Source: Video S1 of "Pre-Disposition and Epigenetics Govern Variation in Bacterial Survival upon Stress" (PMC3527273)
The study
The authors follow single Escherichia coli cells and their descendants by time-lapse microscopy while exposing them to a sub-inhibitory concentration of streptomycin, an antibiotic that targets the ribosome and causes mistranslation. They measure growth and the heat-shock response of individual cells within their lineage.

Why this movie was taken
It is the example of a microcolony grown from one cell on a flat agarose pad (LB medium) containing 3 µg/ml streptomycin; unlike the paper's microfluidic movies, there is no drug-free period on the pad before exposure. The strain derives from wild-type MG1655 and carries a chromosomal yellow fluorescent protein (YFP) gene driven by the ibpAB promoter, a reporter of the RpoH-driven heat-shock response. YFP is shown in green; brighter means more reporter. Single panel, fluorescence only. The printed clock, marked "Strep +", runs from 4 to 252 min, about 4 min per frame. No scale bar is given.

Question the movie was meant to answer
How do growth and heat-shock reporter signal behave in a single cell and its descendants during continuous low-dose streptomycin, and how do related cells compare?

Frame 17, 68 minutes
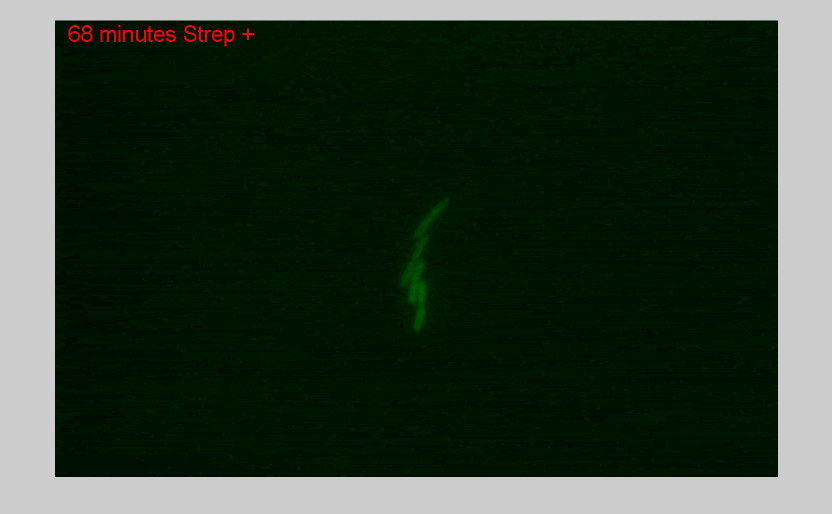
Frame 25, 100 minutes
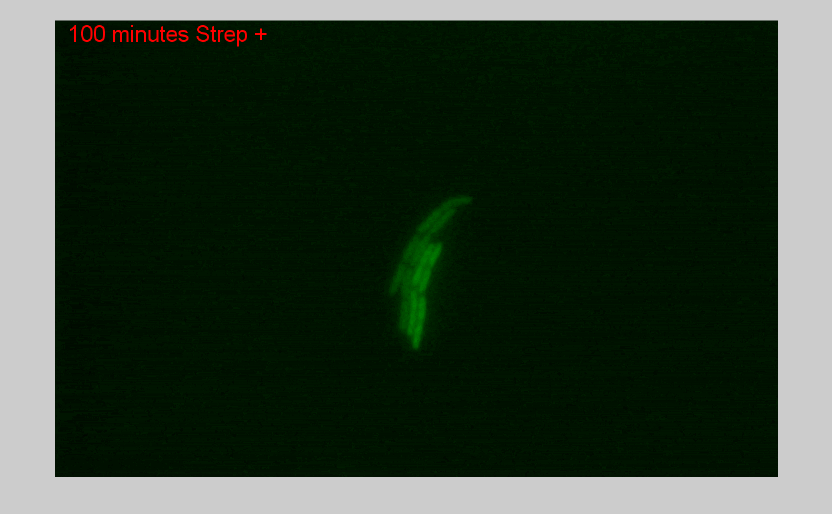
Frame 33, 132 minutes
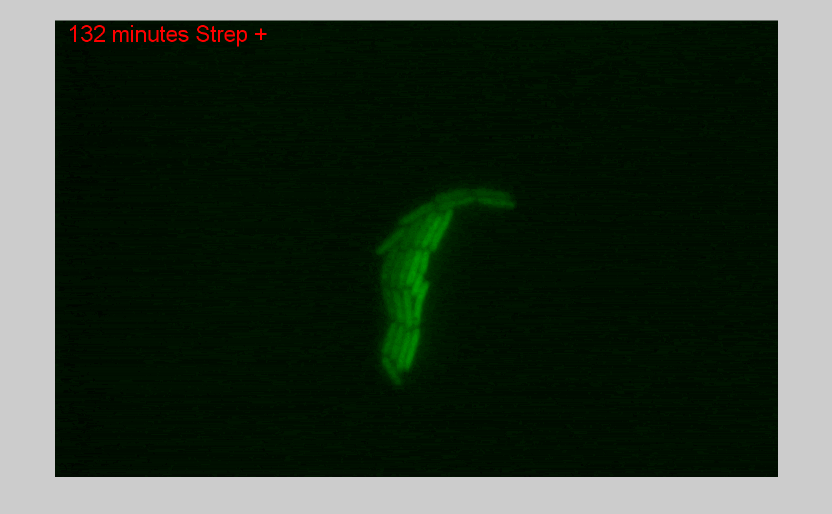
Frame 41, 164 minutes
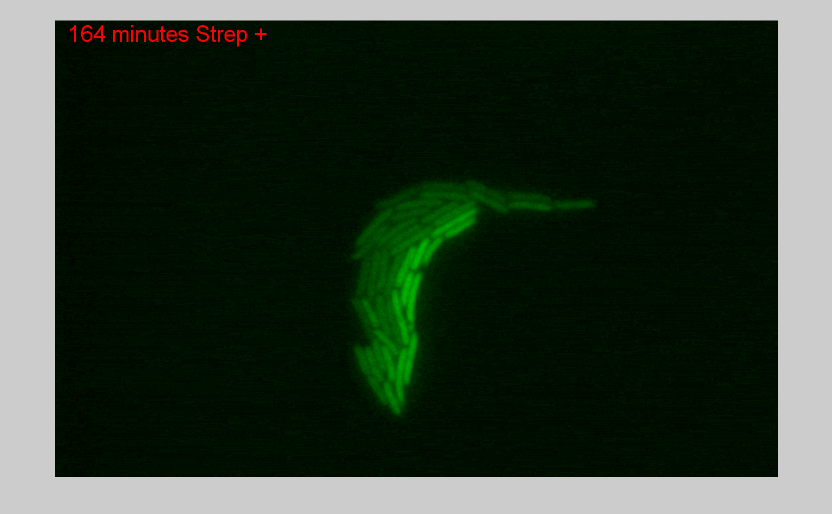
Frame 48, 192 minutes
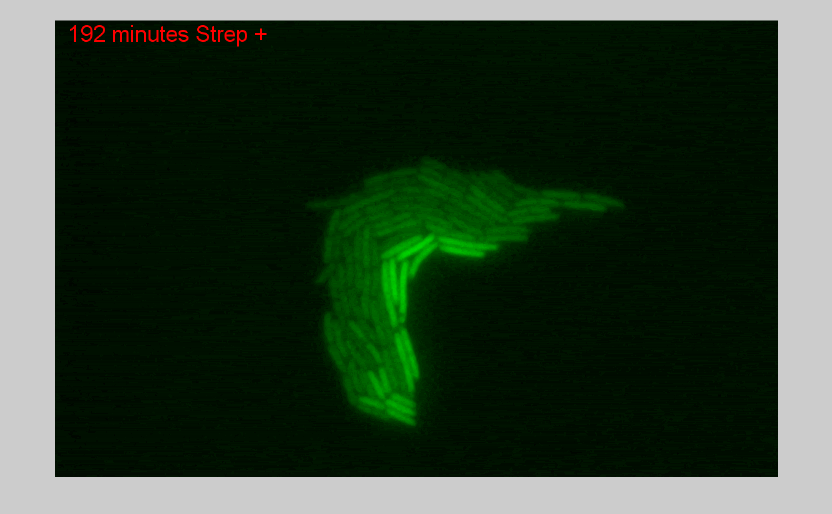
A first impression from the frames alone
A high-reporter state arises in one first sister and is kept in much of her lineage for several generations under a uniform drug. Seen: the first sisters look alike at 36 min. From about 48-68 min one sister's line is brighter, and the brightest, slowest cells at 100, 164 and 212 min trace back to her. Dimmer cells touching them come largely from the other sister. Known: growth dilutes a stable protein, so inherited YFP alone would lose half its excess at each doubling. Inference: descendants inherit a higher rate of reporter synthesis, through drug load, leaky membrane, aggregates or chaperone shortage. That is epigenetic memory, since mutation in one sister at the first division is possible but unlikely.

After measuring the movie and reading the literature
One first daughter founds the bright, slowing branch
Under low streptomycin, the two daughters of one bacterium start equally bright, but within about a cell cycle one becomes more stressed and her tracked descendants stay brighter and slow towards a stop, as the authors already describe for this very movie.

What the movie cannot test comes first. It is one colony and one pair of sisters, without phase contrast, drug-free regrowth or sequencing. Cause, drug uptake and mutation are untested here.

What is seen. The founder divides by 16 min into two daughters of equal brightness and growth (B/T 1.01 at 16 min, 0.98 at 36 min; both double in 26 min). From about 48 min the lower daughter's line, B, pulls ahead: 1.15 at 52 min and 1.40 at 68 min. At 112 min all 8 B cells are brighter than all 8 traced cells of the other line, T; at 212 min 10 of 10 traced B cells exceed the 99th percentile of T. Lineage was followed by eye. B's doubling time lengthens from 28 to 39, 57 and 75 min while T stays at 24-27 min. A weaker bright group at the lower tip arises within T. The observation is confirmed.

Is it position? T cells touching B are dimmer than any B cell. They look brighter than distant T cells, but scattered light explains most of this: at 168 min corrected values are about 57 beside B and 49-61 further away. At 112 min a residual gradient remains (about 48 falling to 28-38), so some neighbour effect is not excluded.

Is it inherited synthesis? Two measurements disagree. Uncorrected, B makes more YFP per area only at 52-88 min, and production is equal afterwards. With scattered light modelled, B makes 1.65 times more early and about 1.3 times more later, with a range of 1.19-1.48 in the last window over border positions. I accept the corrected version cautiously. Because B also grows two to three times more slowly late on, weaker dilution probably keeps more of the gap than synthesis does. The first reader's inference is therefore partly supported.

Elsewhere. By eye, neither of the two microfluidic movies shows a whole branch split off. The published trees do mark a significant first-division difference for both, though not at 90 min for S2, and with bright and dim cells in both halves.

In the paper. The authors state this finding for this movie: daughters differentiating as early as the first division, one branch brighter, slower and finally dead. They also give the epigenetic reading, autocorrelation, feedback model and permeability evidence. The finding is real and already published. What remains is a rough division of the gap into synthesis and dilution, both already in their model.

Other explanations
(1) Neighbour or local environment: against, T cells touching B stay much dimmer (8 of 8 T below all 8 B at 112 min), and after subtracting open-side haze T is about 57 beside B and 49-61 further off at 168 min. For it: at 112 min and earlier some gradient remains after that subtraction (about 48 beside B, 38 at 15-22 px, 28 at 22-32 px), the traced T cells nearest B are the brightest T (82-84), and B sits on the inner edge, so position is not fully separated. 0.05.
(2) Passive carry-over of YFP: against, sisters start equal and the ratio rises through several doublings. 0.02.
(3) Mutation in B: not testable here; the paper argues against it from rapid, reproducible variability and a stressed-then-recovered culture. 0.02.
(4) Display, focus or haze artefact: against, ratios are within frame, rise when haze is modelled, and growth differs too; unknown display scaling remains. 0.01.
(5) Old-pole or aggregate inheritance: a possible cause within the best explanation; founder pole age unknown, no aggregate resolved. Cannot tell.

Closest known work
PMC3527273 (source; text, main figures and Text S1 opened): same movie, same claim, same epigenetic reading. Left as new: only a rough split of the Video S1 gap into synthesis and dilution.
PMC6112618 (passages opened): aggregates after sublethal heat or streptomycin are inherited asymmetrically as memory; there it is protective and follows stress removal, here stress is continuous and the bright branch slows.
PMC6147132 (passages opened): E. coli lineages in 6 ug/ml streptomycin lengthen their doubling time and then stop; same slowdown, no heat-shock sister split.
PMC5559607 (passages opened): sister fates after heat uncouple very early after division; no clade-long persistence.
PMC8212987 (abstract only): review of heritable bacterial variants.

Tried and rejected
First profile script failed (background box included the border). Early clade masks included haze blobs beside B; single-component masks used in a check. My first conclusion, that late production is equal in the two branches, did not survive light-spread correction and three border positions (B/T 1.19-1.48) and is withdrawn. The fitted spread sits at the edge of the tested range (tail 11 px, tail weight 0.5), so corrected values are approximate. Escape of B cells into the growing lower tip was tested by close-up tracking; the tip comes from T. Late thresholded bright area mixes B with newly bright T, not used. S2 and S3 not tracked.

